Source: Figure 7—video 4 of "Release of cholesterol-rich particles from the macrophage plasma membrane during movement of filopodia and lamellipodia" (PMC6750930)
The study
Earlier work found particles of about 30 nm on the substrate around cultured macrophages. The authors ask how these come to be there and which pools of cholesterol they contain, combining live-cell imaging with scanning electron microscopy (SEM) and NanoSIMS of the same cells.

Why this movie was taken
It is the live-cell part of such a correlative experiment, with mouse peritoneal macrophages kept in 2 µM focal adhesion kinase (FAK) inhibitor; FAK is involved in focal adhesion disassembly. Cells are on iridium- and poly-D-lysine-coated gridded glass-bottom dishes. Single greyscale panel with no fluorescent marker; the cholesterol probes were added only after filming. Recorded with a 20× objective at 37°C, every 5 min for 24 h; the caption says this is the final 10 h, though the file has fewer distinct frames than that implies. The dashed white box marks the area later imaged by SEM and NanoSIMS; a red arrow, where present, is the authors' pointer. No clock or scale bar is visible in the first and last frames.

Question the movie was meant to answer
How do the macrophages and their edges behave over time under the FAK inhibitor, particularly in and near the boxed area?

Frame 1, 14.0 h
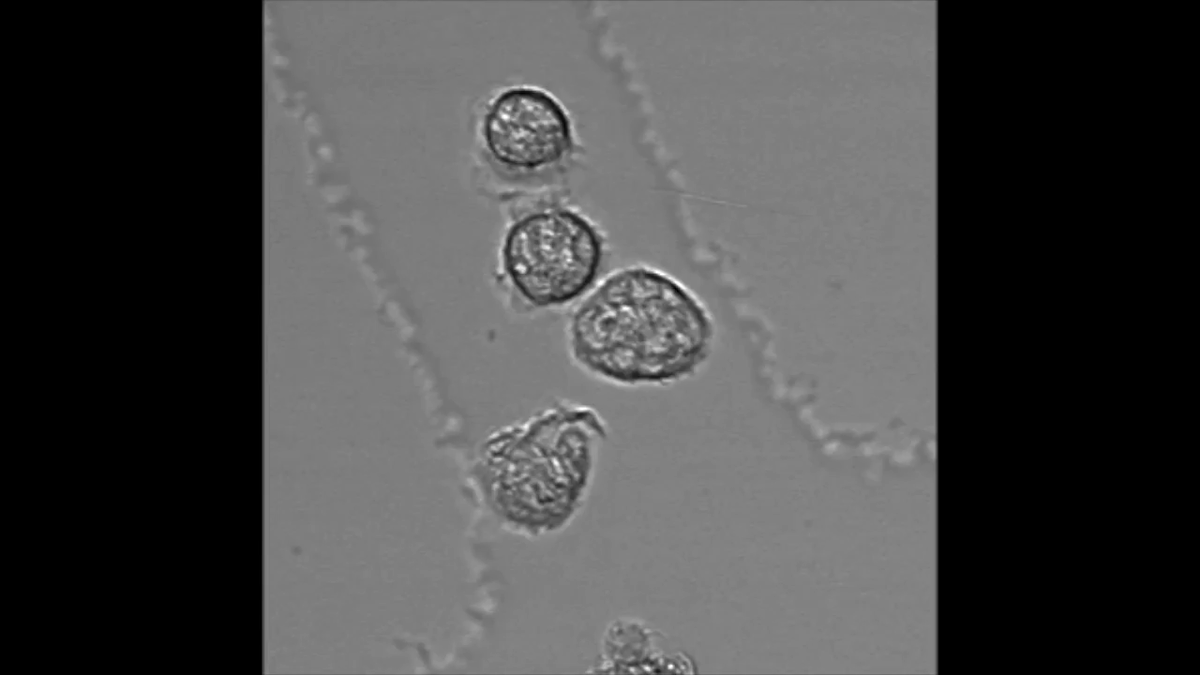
These are mouse peritoneal macrophages, professional phagocytes that normally explore a surface by pushing out actin-driven lamellipodia and ruffles, gripping with integrin-based adhesions, then releasing those adhesions so the edge can withdraw. FAK helps turn adhesions over. With it inhibited, contacts should let go poorly, and a retracting edge might tear or leave membrane behind, a plausible source for the roughly 30 nm particles. Those particles are far below the resolution of this unlabelled movie, so here we can follow only the edges; SEM and NanoSIMS must reveal what they deposit.

The cells have probably been in inhibitor for many hours already, and they are not in one uniform state. The two upper cells are compact and round, with steep, dark-rimmed bodies, yet thin, ragged material fringes them and lies in the gap between them, probably flat lamella or retraction fibres still holding the substrate. Their larger neighbour is broader and full of vesicle-like texture, with only short projections at its margin. The lowest complete cell is the most polarised, raising a folded, ruffle-like sheet on one side, so actin-driven protrusion apparently persists under the drug. A single frame cannot show which edges are advancing or retracting. The jagged lines flanking the cells are probably the dish's engraved grid.

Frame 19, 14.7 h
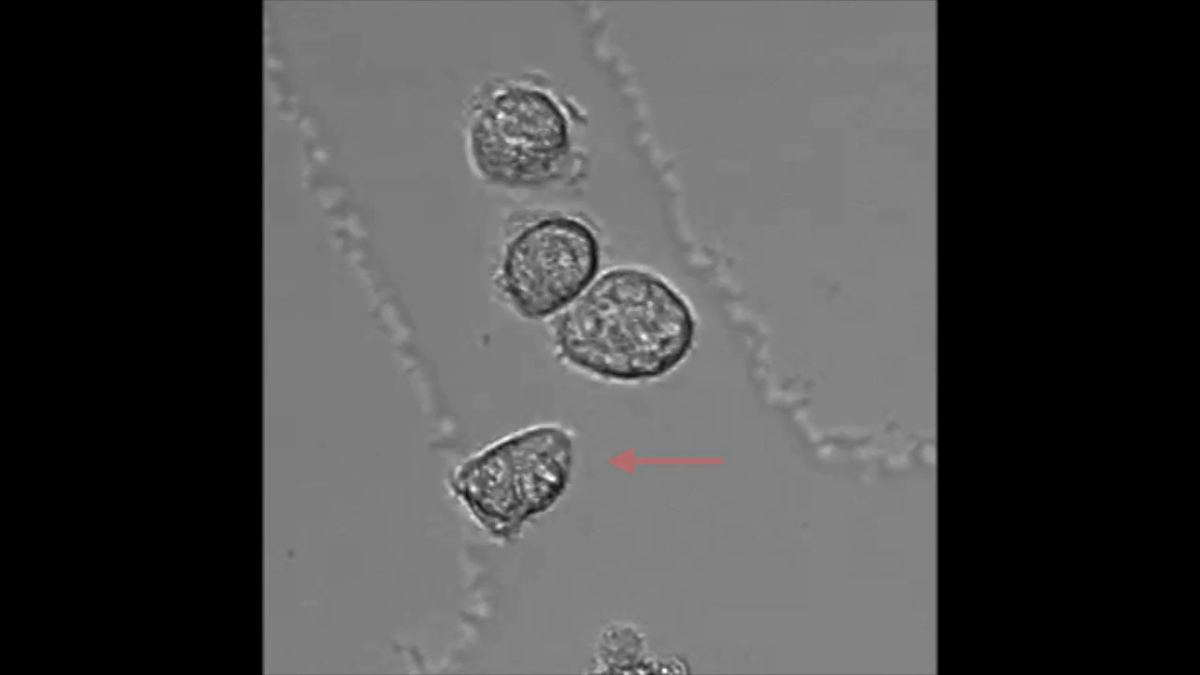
The macrophages are cycling quickly between protrusion and withdrawal while their bodies barely travel, so the inhibitor has not frozen their edges. The lowest cell spreads a flat sheet and pushes a ruffled lobe toward the nearby grid line, then pulls the lobe back within about 10 minutes. It next keeps a thin, ragged lamella on the side facing its large neighbour, and by 14.7 h has drawn this in too, ending compact and smooth-edged beside the authors' arrow. Branched actin assembly probably drives each advance, and myosin contraction the recoil.

The upper two cells also send out transient skirts, and the topmost throws one far sideways before losing it. Their fringe is therefore mostly active lamella rather than the static retraction fibres I suggested. Adhesions can evidently still release, perhaps imperfectly: the vacated substrate looks clean, but 30 nm fragments would be invisible here, and without an untreated cell the drug's effect cannot be judged.

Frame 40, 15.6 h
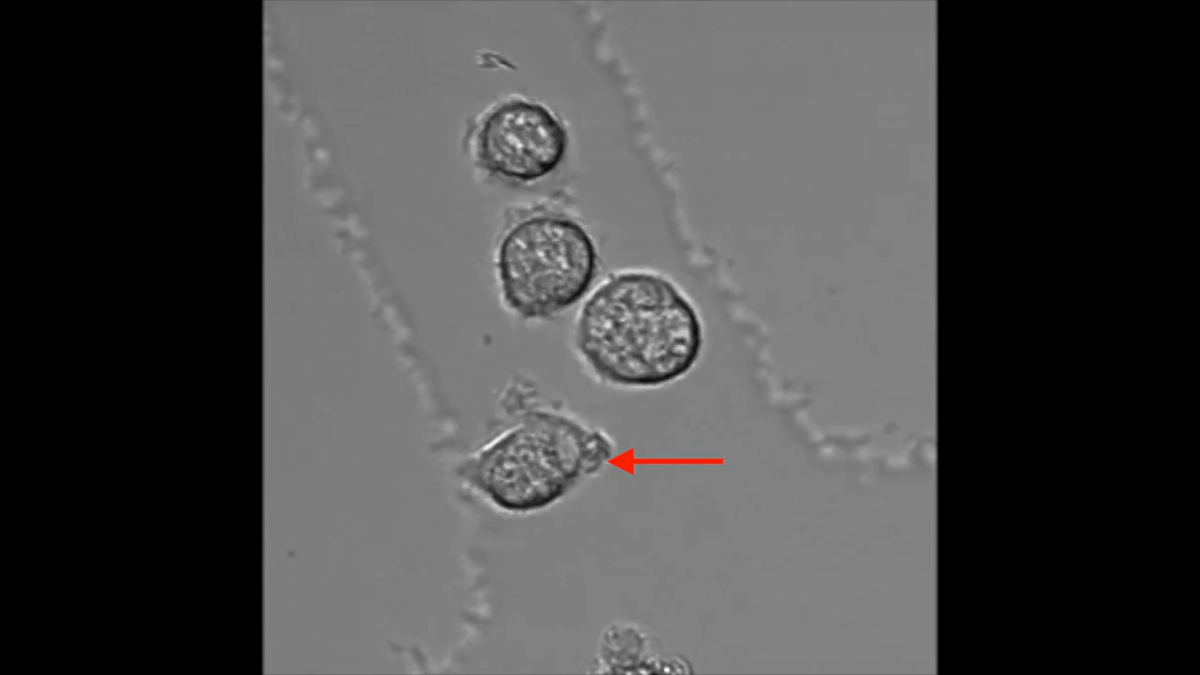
The lowest macrophage runs through another full cycle of spreading and collapse, then starts a third advance, this time into the ground the authors' arrow marks. It flattens into a broad, folded sheet by 14.9-15.0 h and rounds up by 15.2 h. It then re-extends, first with a spike and small lobes and later as a tongue, and by 15.6 h a knobbly ruffle reaches the arrow tip. Probably Rac- and Arp2/3-driven actin assembly builds each sheet, and weak anchorage or contractility makes it collapse. Because the cell repeatedly covers and vacates the same patch, membrane could be deposited there, though none is resolved.

The large neighbour does the opposite: it loses its marginal projections, rounds up and opens a clear gap from the middle cell, so that contact could release. The topmost cell also contracts to a smaller, rounder outline. The isolated sliver beyond it is probably drifting debris rather than shed membrane, since similar slivers appear briefly far from any cell.

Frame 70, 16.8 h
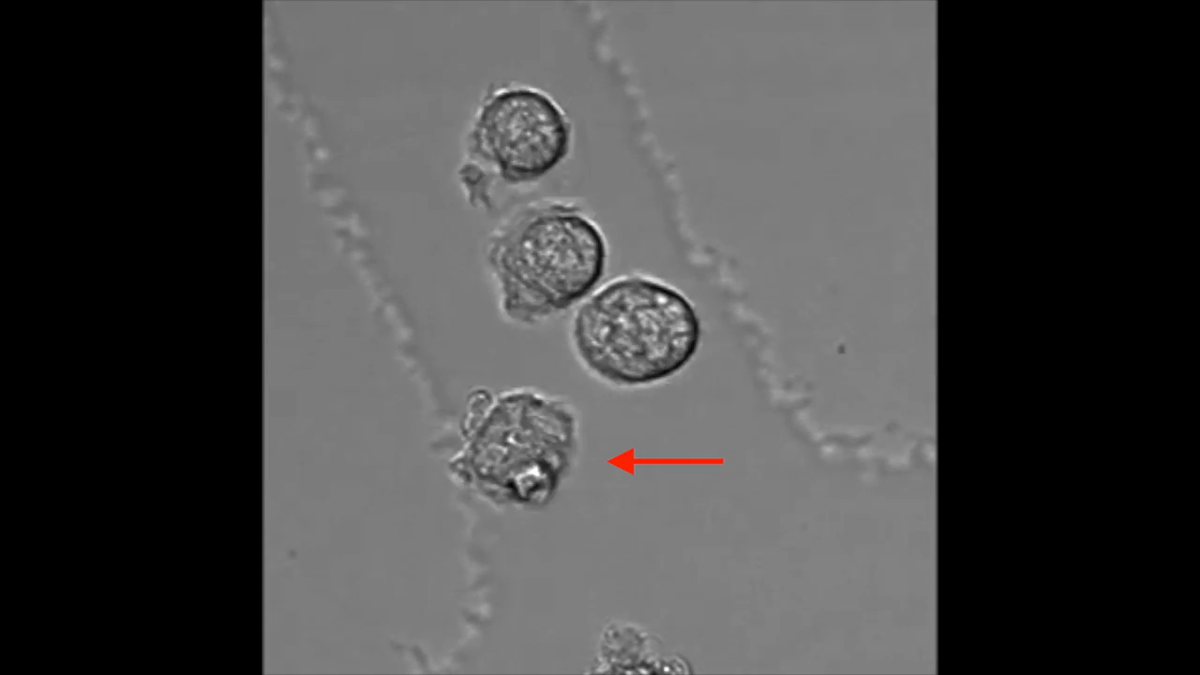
The lowest macrophage keeps protruding but cannot settle on one front. Its ruffle leaves the arrow by 15.7 h as another forms at the opposite end; a thin, spiky lamella regains the arrow tip at 16.0 h and is gone by 16.1 h. Folded lobes then rise on the sides facing its neighbours at 16.1-16.2 h, beside the grid line at 16.3-16.4 h, toward the large neighbour at 16.6 h, and at both ends by 16.7 h. Rival actin-driven fronts probably compete, so each front is largely replaced from one image to the next with little net travel. The repeatedly vacated patch shows no resolvable residue, leaving deposition to SEM.

A bright, dark-rimmed structure lies at this cell's lower margin in successive images from 16.6 h, and at 16.8 h it sits in a broad, folded cell with a looped protrusion elsewhere. It could be a closing ruffle, a macropinosome or a bleb, but uptake is not shown.

The middle cell rounds up, then spreads a fresh lamella away from its large neighbour, which stays round. Their gap closes again, so the earlier separation was not lasting. The ragged piece beside the topmost cell may be lamella or debris.

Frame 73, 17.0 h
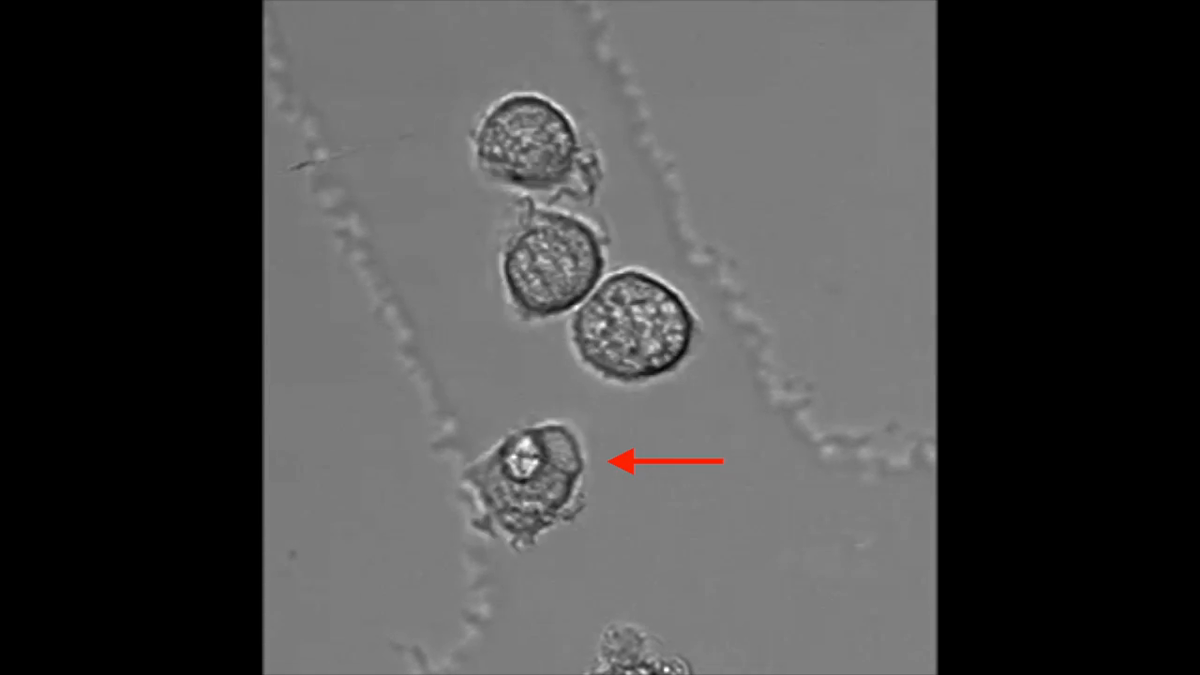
The lowest macrophage shifts its mass and swaps fronts again. It withdraws the looped protrusion and the folds at its upper side, leaving a smooth edge there, and puts out a ragged, spiky fringe at the opposite end.

The bright, dark-rimmed structure now lies near the smooth edge. If it is the same one, it moved only modestly over the substrate while the cell shifted past it in the other direction. Its persistence, now with a rounder rim, favours a large vacuole, a bleb or a refractile particle over a passing ruffle. The pale, smooth-bordered compartment beside it could be another vacuole, a bleb or a folded lamella. Neither engulfment nor closure was seen.

The middle cell draws in its broad lamella within a single image interval of about 7 minutes but still touches its large, round neighbour. The topmost cell loses the ragged piece on one side and gains an attached fringe on the other, so lamella is now the likelier reading. No residue is resolvable on the vacated ground.

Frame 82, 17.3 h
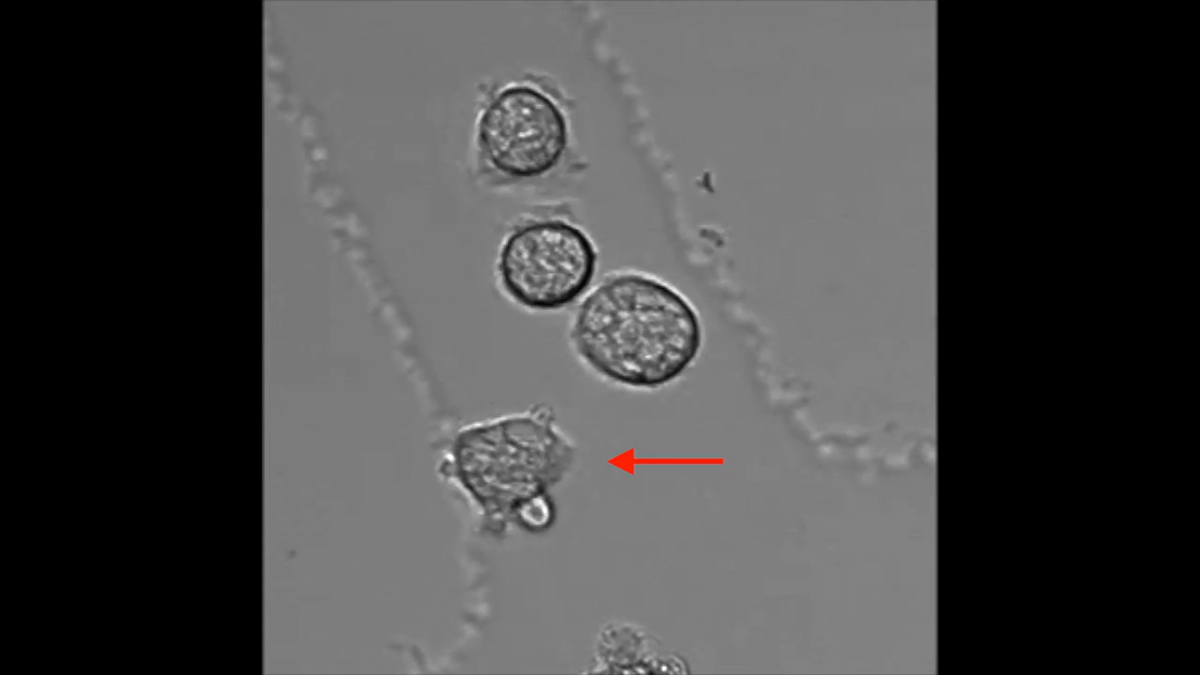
The lowest macrophage remodels its whole outline while its refractile structure changes place again. The cell first spreads, with a frayed edge toward the arrow, then bunches up with a ragged tuft at its lower end, and by 17.3 h has respread with a thin lamella on the arrow side and small knobs elsewhere. The bright structure, if it is one object, lies near the grid-line side at 17.1 h, stands out as a smooth, rounded bulge on the opposite flank at 17.2 h, and bulges from the lower margin at 17.3 h. This weakens my reading of an internal vacuole that barely moved: a bleb, or successive blebs, pushed out by cortical pressure would fit the smooth dome well, though a surface-held particle or a vacuole pushed to the edge remains possible. Images this far apart cannot separate these, and neither uptake nor release is shown.

The topmost cell throws out a wide, thin skirt and withdraws it by the next image. Its body ends smaller and rounder inside a patchy fringe, either thin lamella or retraction fibres still holding the substrate. The middle cell makes a brief ragged lobe, then rounds up, probably by cortical contraction, leaving only a narrow gap to its large neighbour.

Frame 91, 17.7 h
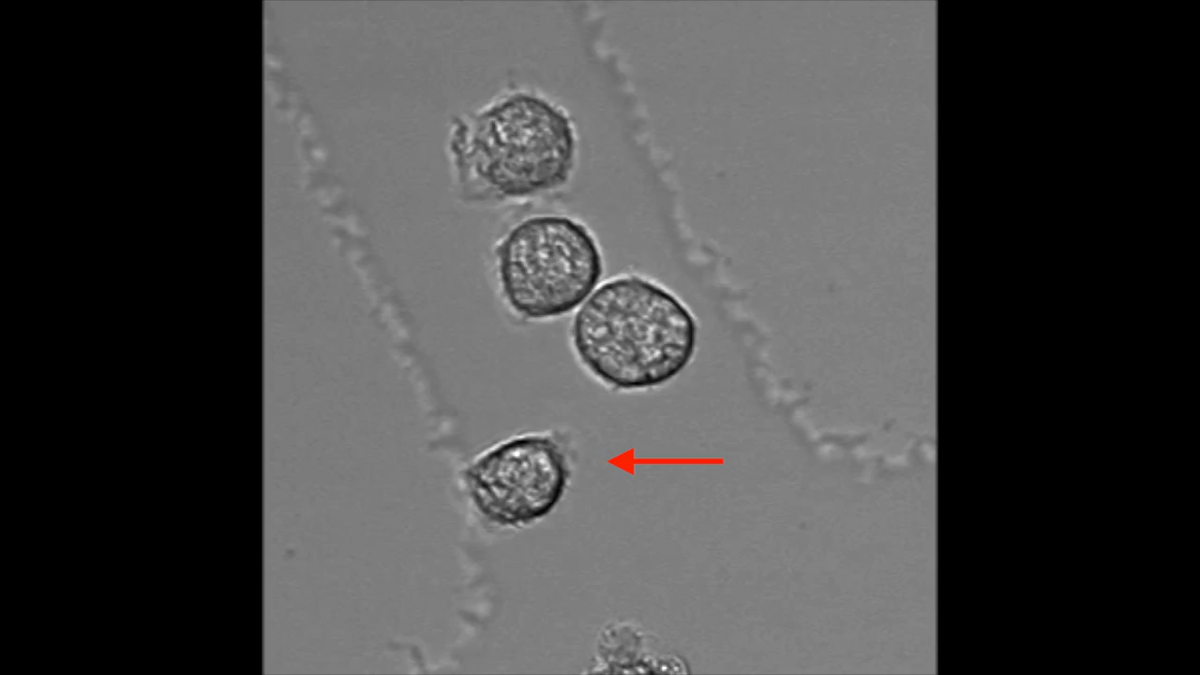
The lowest macrophage stops holding a spread shape and contracts. By 17.5 h its knobs and arrow-side lamella have given way to a tapered outline with concentric folds around a bright centre. A folded edge toward the arrow and a crescent along the lower margin follow at 17.6 h, and both are gone by 17.7 h. The cell ends small and dark-rimmed, with one pointed end at the grid line, probably a remaining adhesion, and a faint fringe toward the arrow.

The refractile bulge has vanished as a separate object within one or two frames. That favours a transient bleb or ruffle over a lasting vacuole or particle, although the bright centre at 17.5 h could be the same structure drawn back over the cell.

The topmost cell throws out a ruffled lobe, loses it and its fringe by 17.6 h, then spreads a new ragged lamella, so that fringe was mostly retractable lamella rather than persistent fibres. The middle cell broadens slightly and meets its still-round, large neighbour again.

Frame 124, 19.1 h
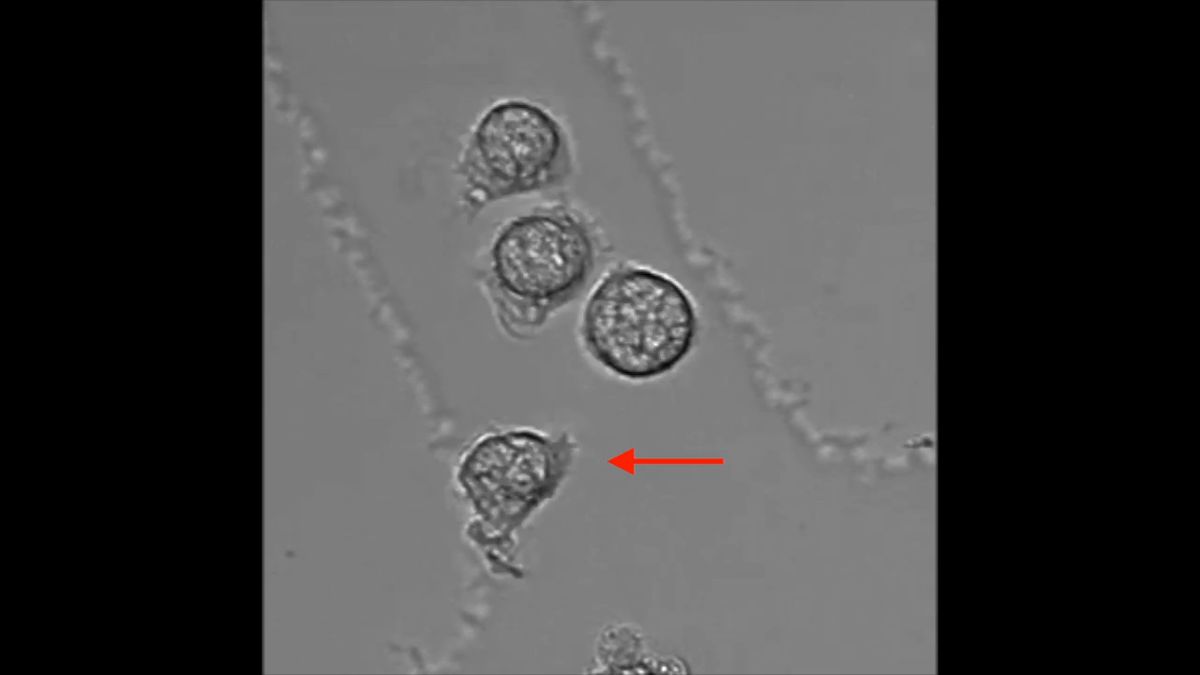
The lowest macrophage leaves its contracted state and, for more than an hour, protrudes repeatedly from the same two poles, one on the arrow side and one at its lower end. The sites recur, but no single front lasts. The arrow-side edge runs through spikes (18.1 h), a knobbly ruffle (18.2 h), a thin curved sheet (18.6 h), a broad folded lobe (18.7 h) and a small wedge (19.0-19.1 h), with nearly smooth edges between some of these. At the lower pole a knotted lobe looks almost detached at 18.3-18.4 h and is gone in the next image, leaving a smooth margin; fresh lobes form there at 18.6 and 18.8 h, and a ragged tail extends by 19.1 h. The first lobe was probably drawn back through a narrow bridge too thin to resolve, but passing debris or a released piece cannot be excluded. Renewed actin assembly at a favoured site explains the recurrence better than slow adhesion release, though the tail alone could be either.

The upper two cells keep moving their lamellae around their margins. The middle one fringes toward the topmost cell at 18.8-18.9 h, then fans out a looped, folded sheet on the opposite side by 19.1 h. Its large neighbour, slightly flattened and coarsely vesiculated until 18.8 h, rounds up and separates, probably by cortical contraction. No residue is resolvable.

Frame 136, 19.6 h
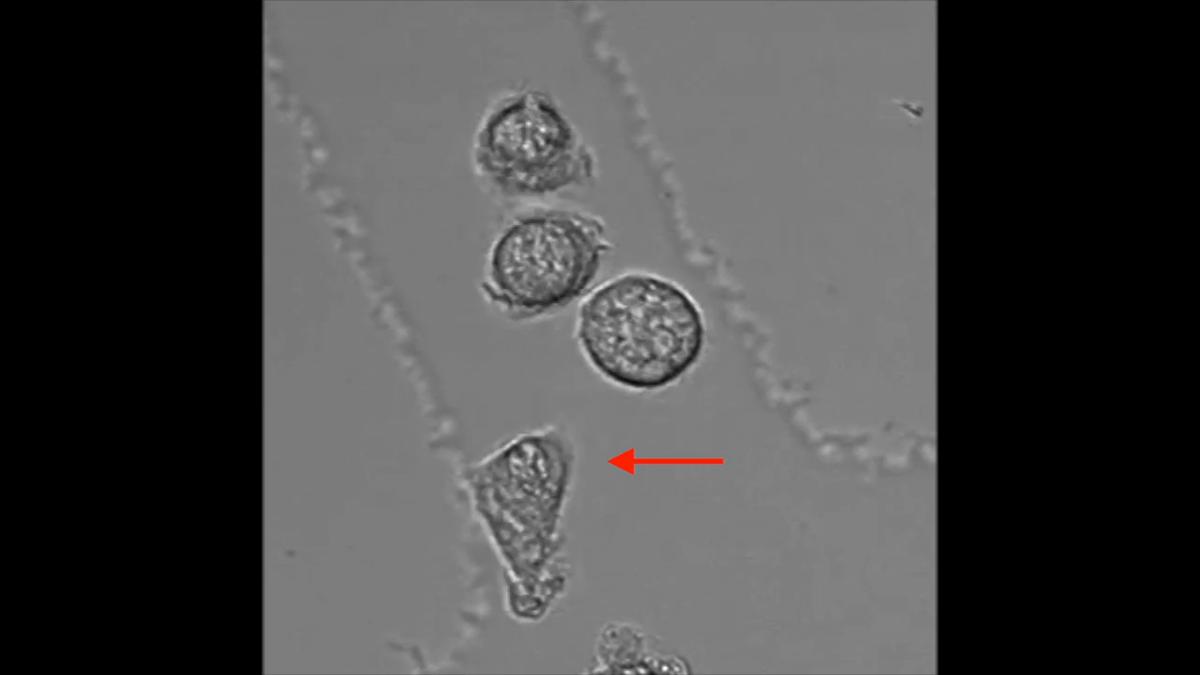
The lowest macrophage resets its lower pole and then throws most of its mass into it, ending as a long wedge. The ragged tail is drawn in by 19.2 h, and by 19.3 h that end is smooth, so slow adhesion release was not holding it for long. The cell meanwhile points toward the grid line and raises a thin looped ruffle near the arrow. At 19.4-19.5 h a faint, flat sheet appears beyond the lower end, and by 19.6 h a thick, tapered body with a knobbly tip extends in that direction. Probably actin assembly pushed out a thin lamella first, and cytoplasm then flowed in behind it. The arrow side keeps only a narrow margin. The wedge is seen in only one image, so its stability is unknown.

The middle and topmost cells keep throwing folds from changing parts of their edges. The large neighbour stays round, with only a small spike at 19.3 h, and nearly regains contact with the middle cell. The briefly vacated ground shows no resolvable residue.

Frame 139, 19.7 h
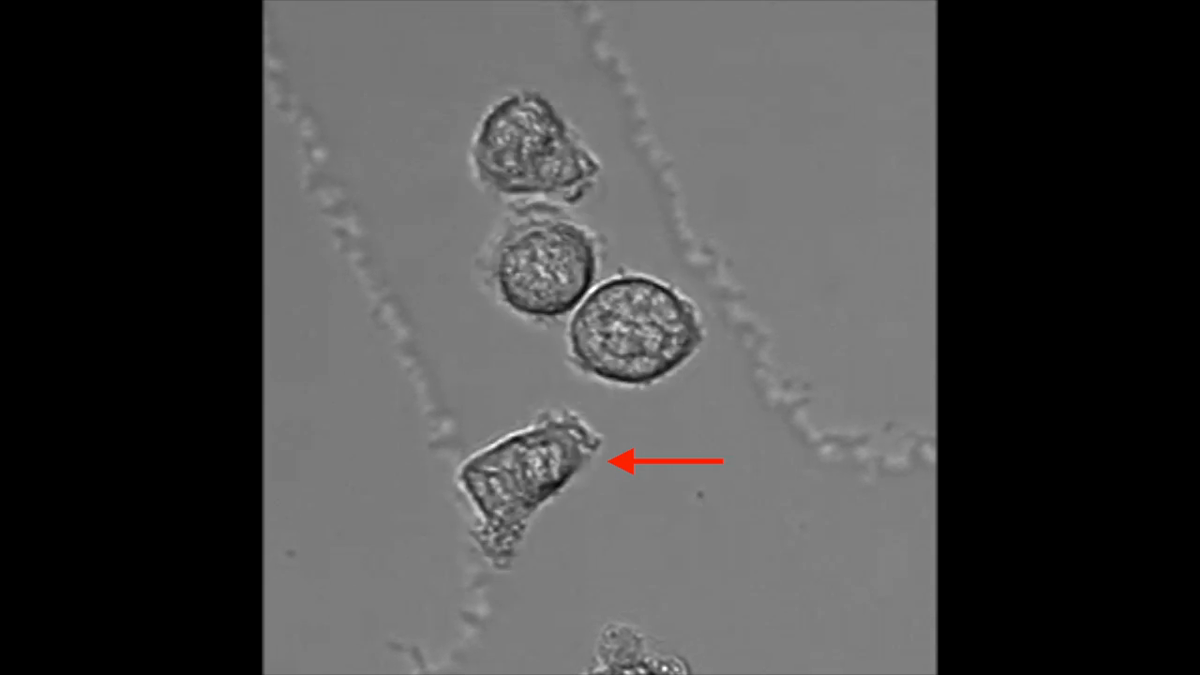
The lowest macrophage abandons its lower pole within about one image interval and swings its mass back to the arrow side. The thick, tapered body shortens to a granular, ragged tail displaced toward the grid line, while a knobbly ruffle reaches almost to the arrow tip. The cell's upper edge now runs nearly straight between the grid-line corner and this ruffle, probably a cortex under tension between two anchored points. Actomyosin contraction probably drew the lower pole in as actin assembly rose at the other front. The tail could be lagging adhesion or collapsing, folded membrane. The ground it left looks clean at this resolution.

The middle cell loses its folds and rounds up inside a faint fringe, touching its large neighbour again. That neighbour breaks its long rounded phase with a blunt point on the side away from this contact, while the topmost cell extends a ruffled lobe.

